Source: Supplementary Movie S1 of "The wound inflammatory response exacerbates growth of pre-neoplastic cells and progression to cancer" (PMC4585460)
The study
The authors use translucent zebrafish larvae that express oncogenic RasG12V in certain skin cells, make laser wounds in the flank of some of them, and film innate immune cells in living fish to ask how wound inflammation and nearby pre-neoplastic cells relate to each other.

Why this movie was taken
It is the unwounded condition, for comparison with movies of wounded larvae with and without RasG12V cells. It shows one anaesthetised, agarose-mounted Ras+ larva, 5 days post-fertilisation, with no wound and no drug listed. Green: RasG12V-eGFP in pre-neoplastic mucus-secreting (goblet) cells, single or in clones; the paper does not identify the other green structures in view. Red: LysC:dsRed, labelling neutrophils. Single panel, confocal, 63x glycerol lens, 28°C; the region imaged in this series is the flank just above the cloaca. 91 frames, recorded at 1 or 2 frames per min (which one is not stated). No clock or scale bar in the frames.

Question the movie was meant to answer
In an unwounded flank, where are the neutrophils, how do they move, and how do their positions relate to the green cells over time?

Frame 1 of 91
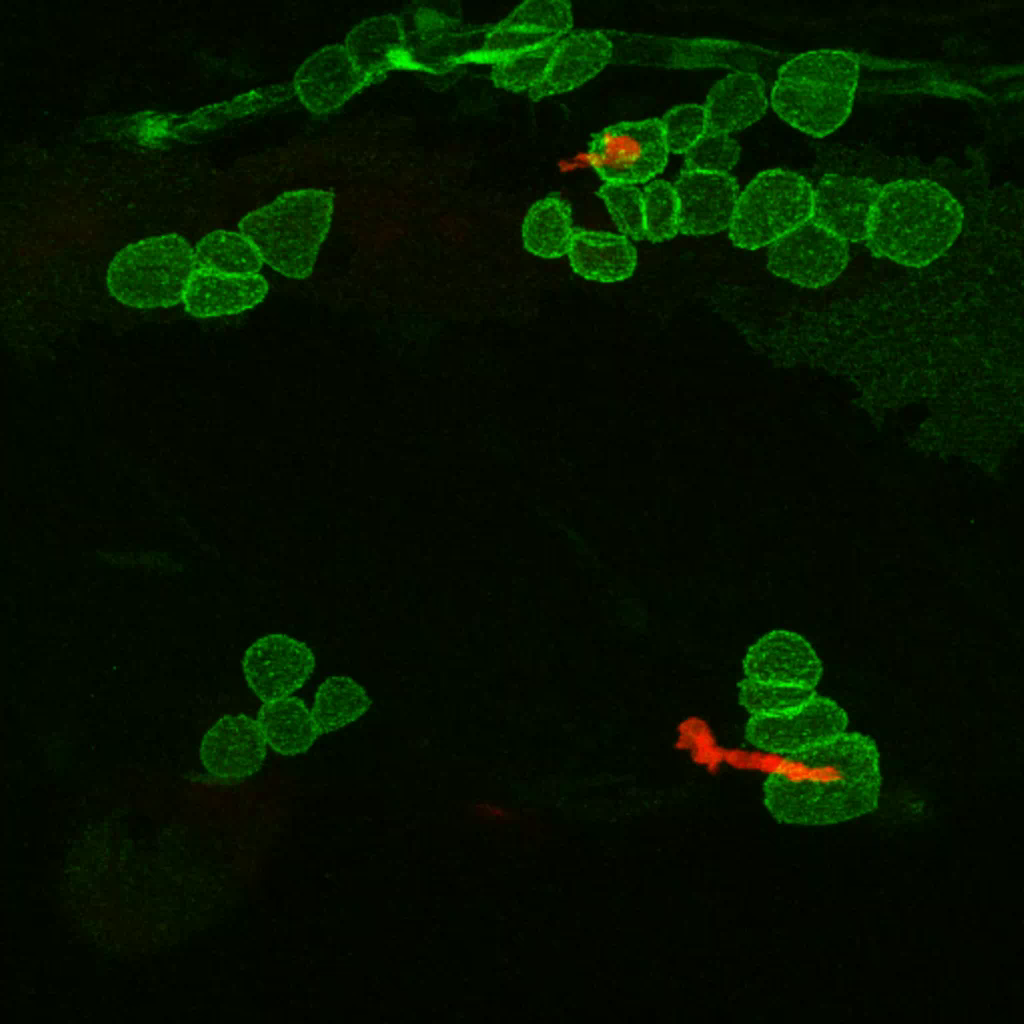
The skin of a 5-day larva is a thin two-layered epithelium with scattered mucus-secreting goblet cells, and here some of those cells express RasG12V-eGFP. Ras is normally anchored to the inner face of the plasma membrane, which fits the reporter outlining each cell. Roughly thirty rounded, outlined cells sit in one large cluster, groups of four and a few positions along a fibrous strand, with wide unlabelled skin between them. The strand and the faint sheet-like patch also carry eGFP, but their identity is not established.

Neutrophils patrol tissue by amoeboid crawling, driven by actin and steered by chemical cues. In earlier zebrafish work, Ras-transformed skin cells attracted them without injury, partly through hydrogen peroxide (PMC3001901). With no wound here, the movie probes whether the pre-neoplastic cells alone hold neutrophils nearby.

Two clear LysC:dsRed bodies already overlap RasG12V cells. One is stretched out, its narrow end over the largest cell of a foursome and its lobed end on unlabelled skin; it covers more than twice the area of the other, so it may be two touching neutrophils. The other is compact over a cell of the large cluster, extending a thin process outward. Such shapes suggest active crawling, but one frame cannot give direction, and overlap does not prove contact because their depths are unresolved.

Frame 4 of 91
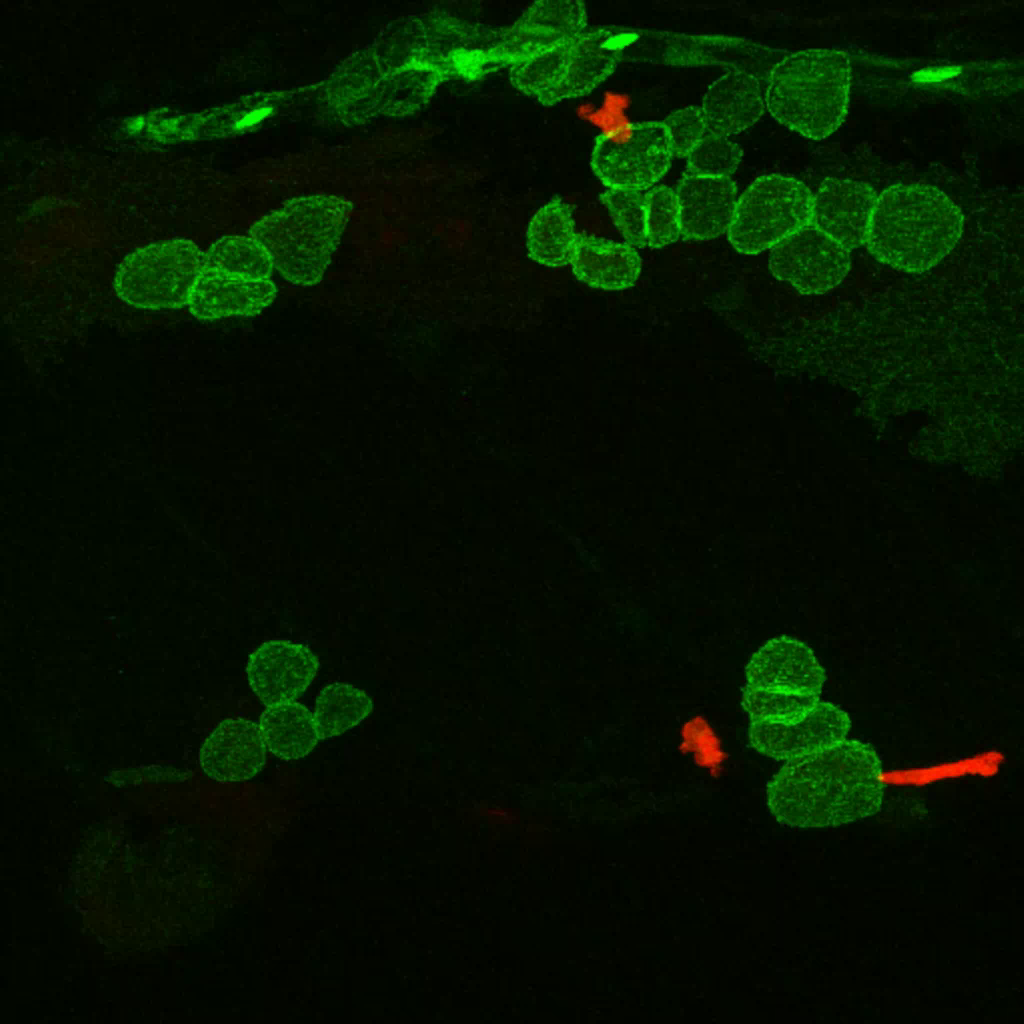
The neutrophils are moving over the RasG12V cells and off again rather than settling on them, so without a wound these encounters can be brief. The elongated body separates into two cells: a lobed one that stays on unlabelled skin beside the foursome, barely moving, and a slender one that crosses the foursome's largest cell. Only its tail still touches the far edge, after rather more than a body length of travel in three intervals (1.5 or 3 minutes). Actin-driven protrusion in front and myosin contraction behind would produce this gliding, and the straight shape suggests it is squeezing along a narrow tissue path.

The neutrophil at the large cluster draws in its thin process, then shifts off its RasG12V cell, keeping a small overlap at the edge while extending short lobes. The RasG12V cells remain intact and in place. The new bright bodies along the strand are unidentified and may reflect a depth shift.

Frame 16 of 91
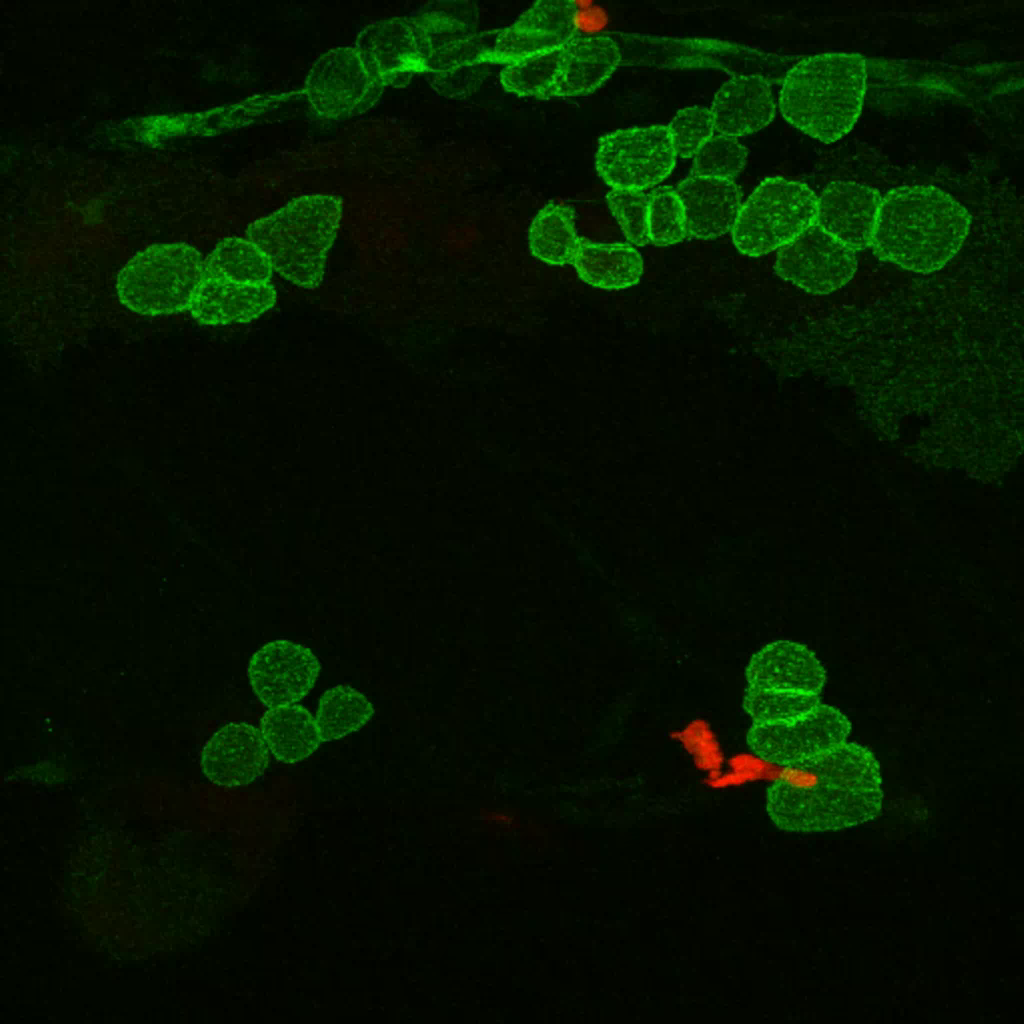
The slender neutrophil turns back and recrosses the same RasG12V cell, so leaving it did not end the encounter. It first clears the foursome completely, then reverses along nearly the same line, pauses partly over the largest cell, and moves most of its body across within the last two intervals (1 or 2 minutes). Reversal requires actin protrusion to switch to the former rear. The repeated path suggests a shared tissue track, perhaps with a local attractant; the neighbouring neutrophil, which stays put while reshaping its lobes, is another possible source, since the returning cell now almost touches it. A faint line crosses the RasG12V cell near this path, but it also shows at frame 6 when no neutrophil lies over the cell, so it cannot simply be a dent made by the passage.

The other neutrophil leaves the large cluster, stretches over RasG12V cells beside the strand, and is now partly out of view. The strand's bright bodies appear and vanish at different positions, so cells flowing through a vessel could explain them better than a depth shift.

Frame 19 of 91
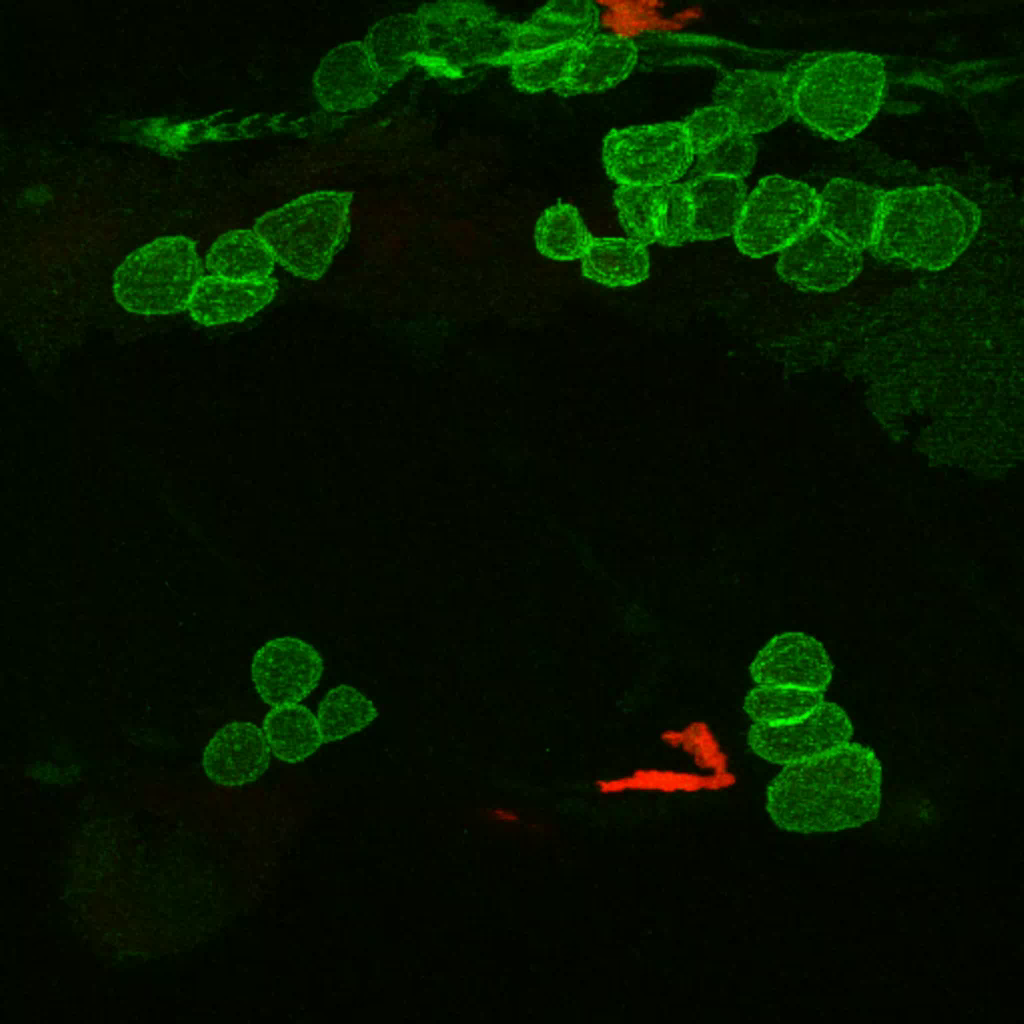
The slender neutrophil finishes its return across the largest RasG12V cell of the foursome and keeps crawling away, so this second encounter, about eight intervals (4 or 8 minutes) of overlap, is also transient. It moves in steps: first the front advances while the rear stays over the RasG12V cell, then the rear pulls free and the whole cell glides off, straightening. That sequence fits actin-driven protrusion followed by release of rear adhesions and myosin contraction, though neither is labelled.

Its front passes the neighbouring neutrophil, leaving only its rear touching or overlapping it. That weakens my suggestion that the neighbour drew it back, and fits patrol along a tissue track better. The neighbour again stays put. The RasG12V cell stays intact after the passage, its faint internal lines coming and going.

Beside the strand, the other neutrophil changes from compact to spread, sending ragged lobes away from the RasG12V cells while still abutting them. Its body is partly out of view, so its net direction is uncertain.

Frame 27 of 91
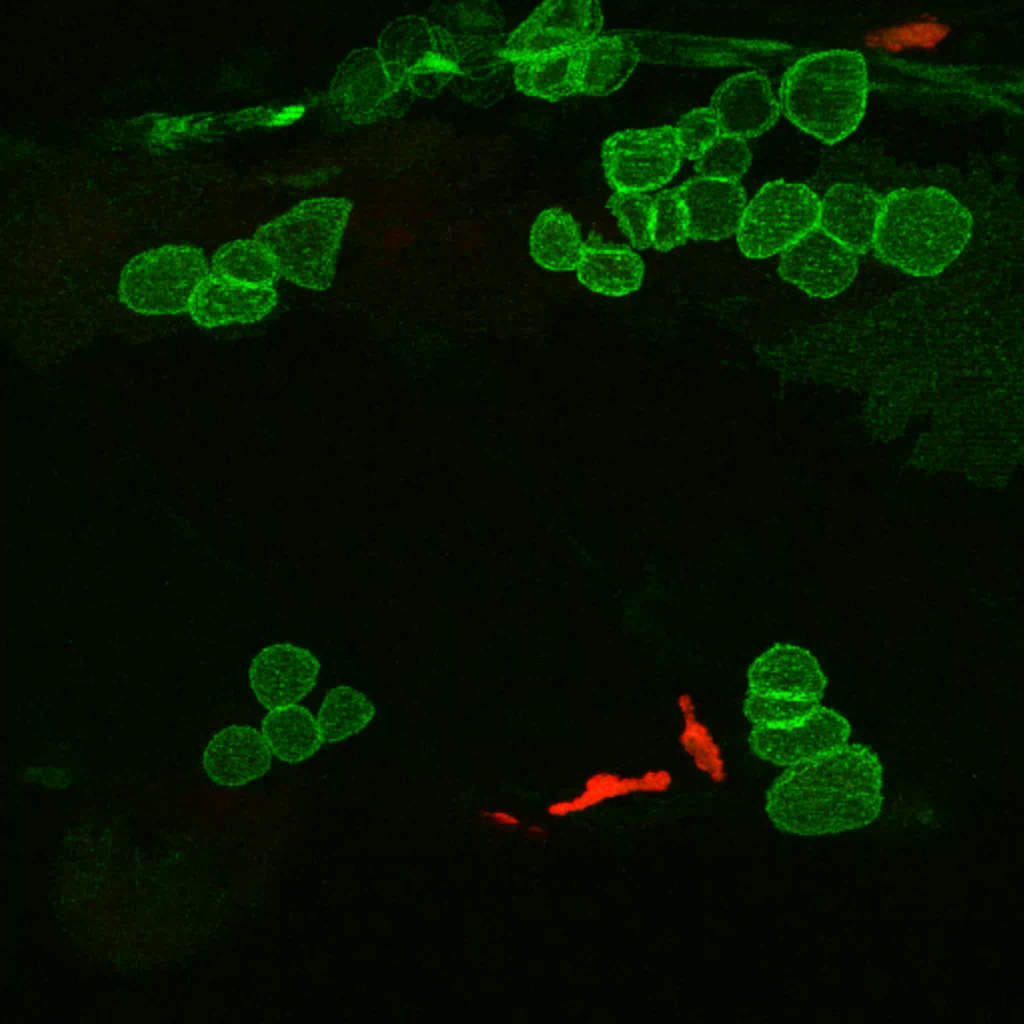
All three clear neutrophils are now off RasG12V cells, so at this moment the pre-neoplastic cells are not holding them. The one beside the strand is the most mobile: it detaches from its RasG12V cells and keeps one direction along the strand, covering two to three body lengths in eight intervals (4 or 8 minutes), with short pauses and changes of shape on the way. That stop-and-go pace is far too slow for blood flow and fits crawling, perhaps with the strand's tissue as a guide.

In the unlabelled skin beside the foursome, the slender neutrophil pulls free of its neighbour, then stalls; its front stops while its rear draws in as a knob and its middle thickens, as expected if rear contraction outlasts protrusion. Just ahead of it, a small faint LysC:dsRed body emerges and does not move. The neighbour swaps its side lobe for one narrow process, repolarising with little travel and staying close to the foursome without overlapping it.

Faint lines still cross the foursome's largest cell with no neutrophil over it, so they belong to that cell or its surroundings rather than to a passing neutrophil.

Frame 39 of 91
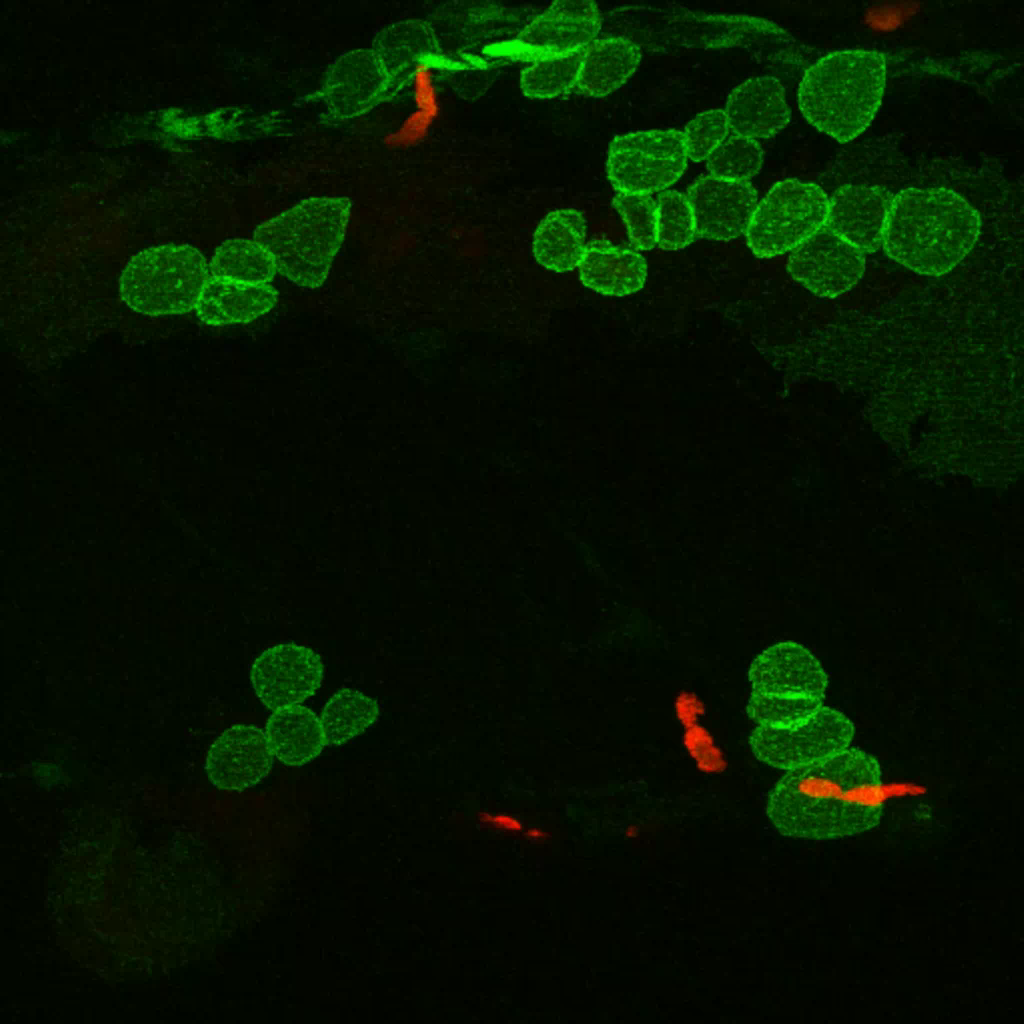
The slender neutrophil reverses again and crosses the foursome's largest RasG12V cell for a third time, so it is shuttling along one line. It lingers in place for about six intervals, reshaping its broad middle, then sets off with its former rear leading. The stall I put down to rear contraction outlasting protrusion now looks more like a reset of polarity. In the next six intervals (3 or 6 minutes) it streams past its neighbour and over the RasG12V cell, and its front already reaches beyond the far edge. In earlier work, LysC:dsRed cells ran straight along the horizontal myoseptum in control skin but turned often among RasG12V clones (PMC3001901). Repeated visits could therefore reflect a weak local attractant, a confining tissue track, or both. The neighbour only thickens its narrow process into a lobe.

Another neutrophil enters at the strand and stretches across its edge beside RasG12V cells, probably having passed over or under them. The earlier strand neutrophil stops progressing, rounds up and dims, as if sinking deeper. The RasG12V cells stay intact, with no build-up of neutrophils.

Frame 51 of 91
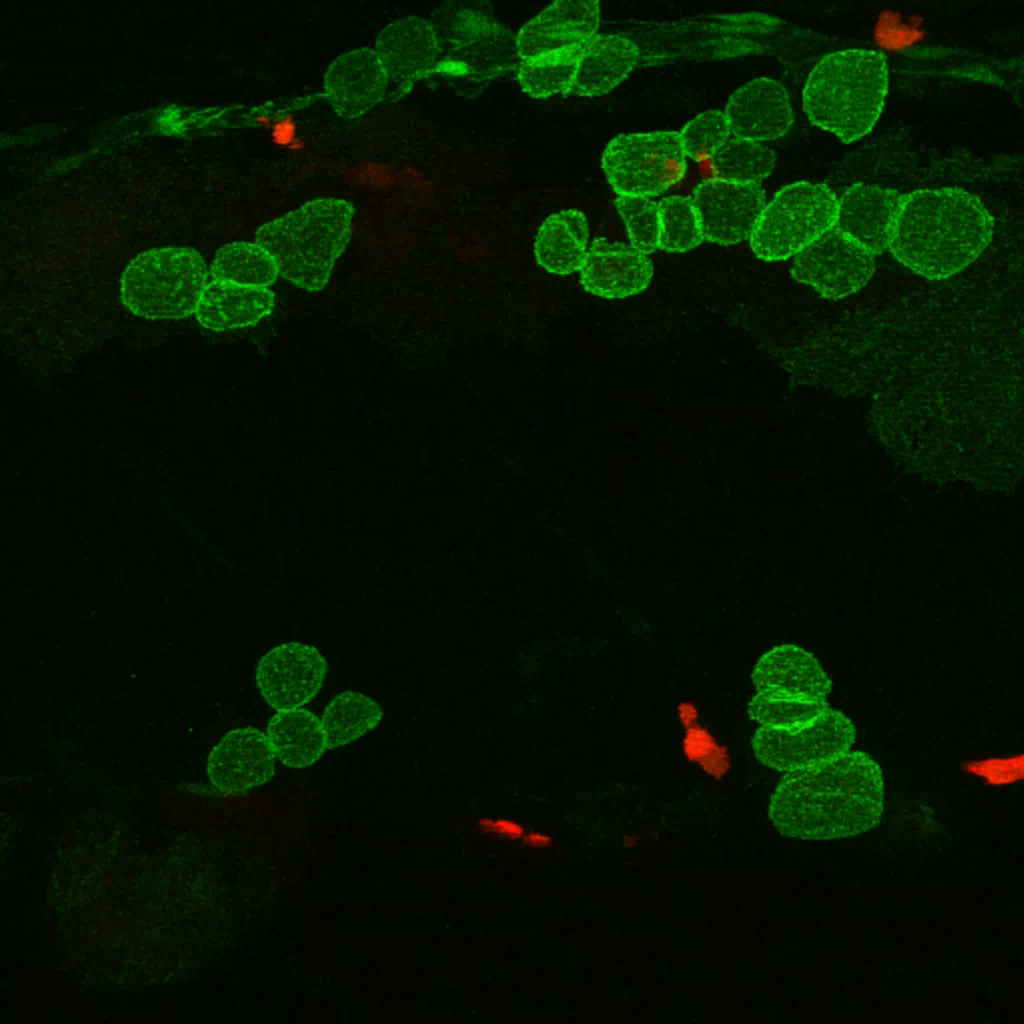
The slender neutrophil completes its third crossing of the foursome's largest RasG12V cell, so repeated contact has still not become retention. Its front pulls ahead while its rear drags over the RasG12V cell, and it is clear within three intervals (1.5 or 3 minutes). It then slows, almost leaves view, and in the last two intervals shifts back with a tapered end toward the foursome. That hints at another polarity switch, consistent with shuttling along a track. The neighbour thins one lobe and broadens its body in place, perhaps anchored by adhesion.

The neutrophil at the strand's edge moves off it and loses most of its signal in a single interval, but it does not vanish: a faint body persists in the same area of skin to the end of the interval, changing shape and shifting only a little. It has probably sunk below the epithelium. At the end, a small neutrophil lies beside the strand and two fragments lie among the large cluster's RasG12V cells; they may be pieces of one cell moving between depths or carried by flow. The earlier strand neutrophil brightens again and reshapes locally, now close to a RasG12V cell. No accumulation develops.

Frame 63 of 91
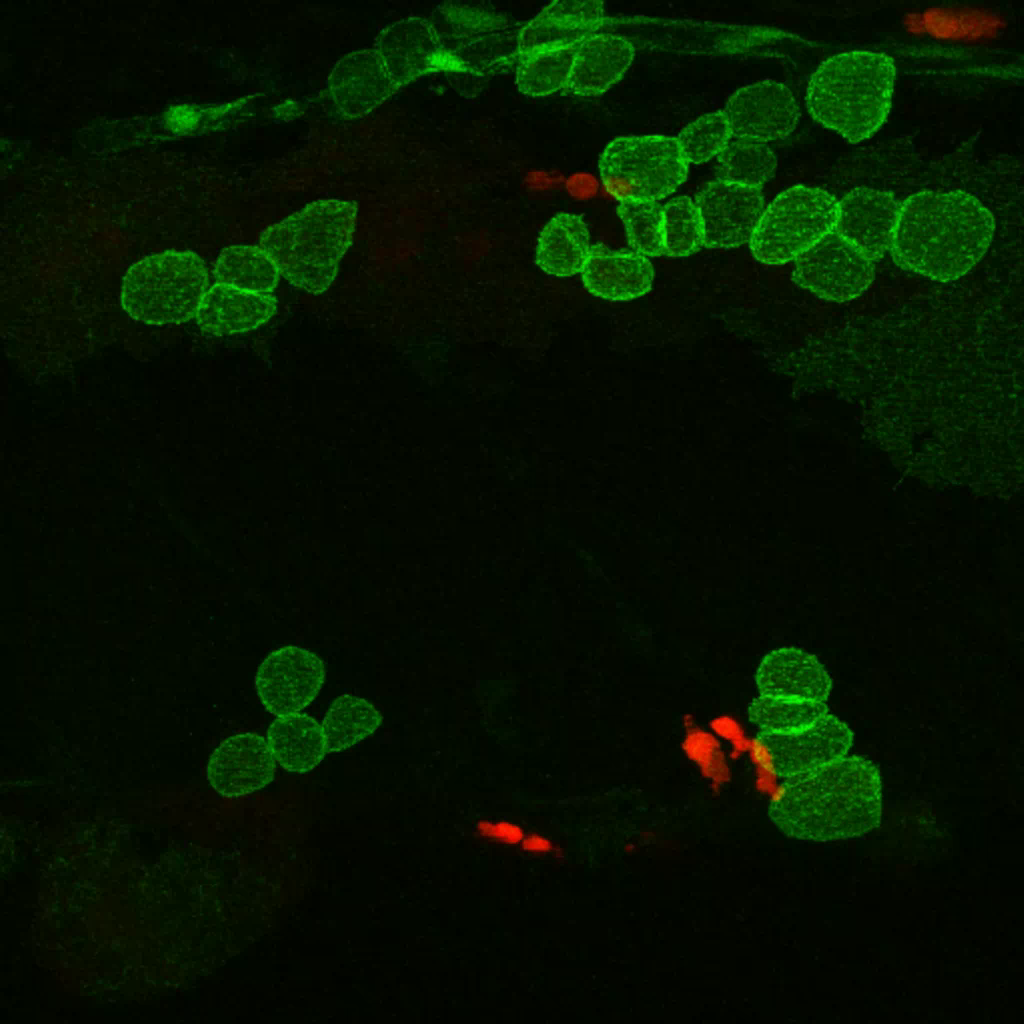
The slender neutrophil makes a fourth pass over the foursome's largest RasG12V cell, but this time it leaves its straight path and lingers. Its narrow front reaches the far edge, its body crosses within five or six intervals (about 3 or 6 minutes), and its front then bends along the foursome's flank. For the last four intervals it stays there, reshaping its lobes and overlapping the edge of one RasG12V cell, then of two. The turn weakens my view of a rigid confining track. A local cue from the RasG12V cells, or from the adjacent neutrophil, could hold it; that neighbour spreads ragged lobes but does not travel.

At the large cluster, faint rounded LysC:dsRed bodies keep appearing, vanishing and reappearing along one line, and the sunken neutrophil is lost from that same line after frame 54. This favours cells carried in a deeper vessel over crawling neutrophils, and a string of bodies may be one moving cell recorded several times during a scan. The strand neutrophil reshapes near the edge of view. A two-part body well away from the RasG12V cells keeps its position but brightens steadily, more likely because the imaged depth creeps toward it than because it changes.

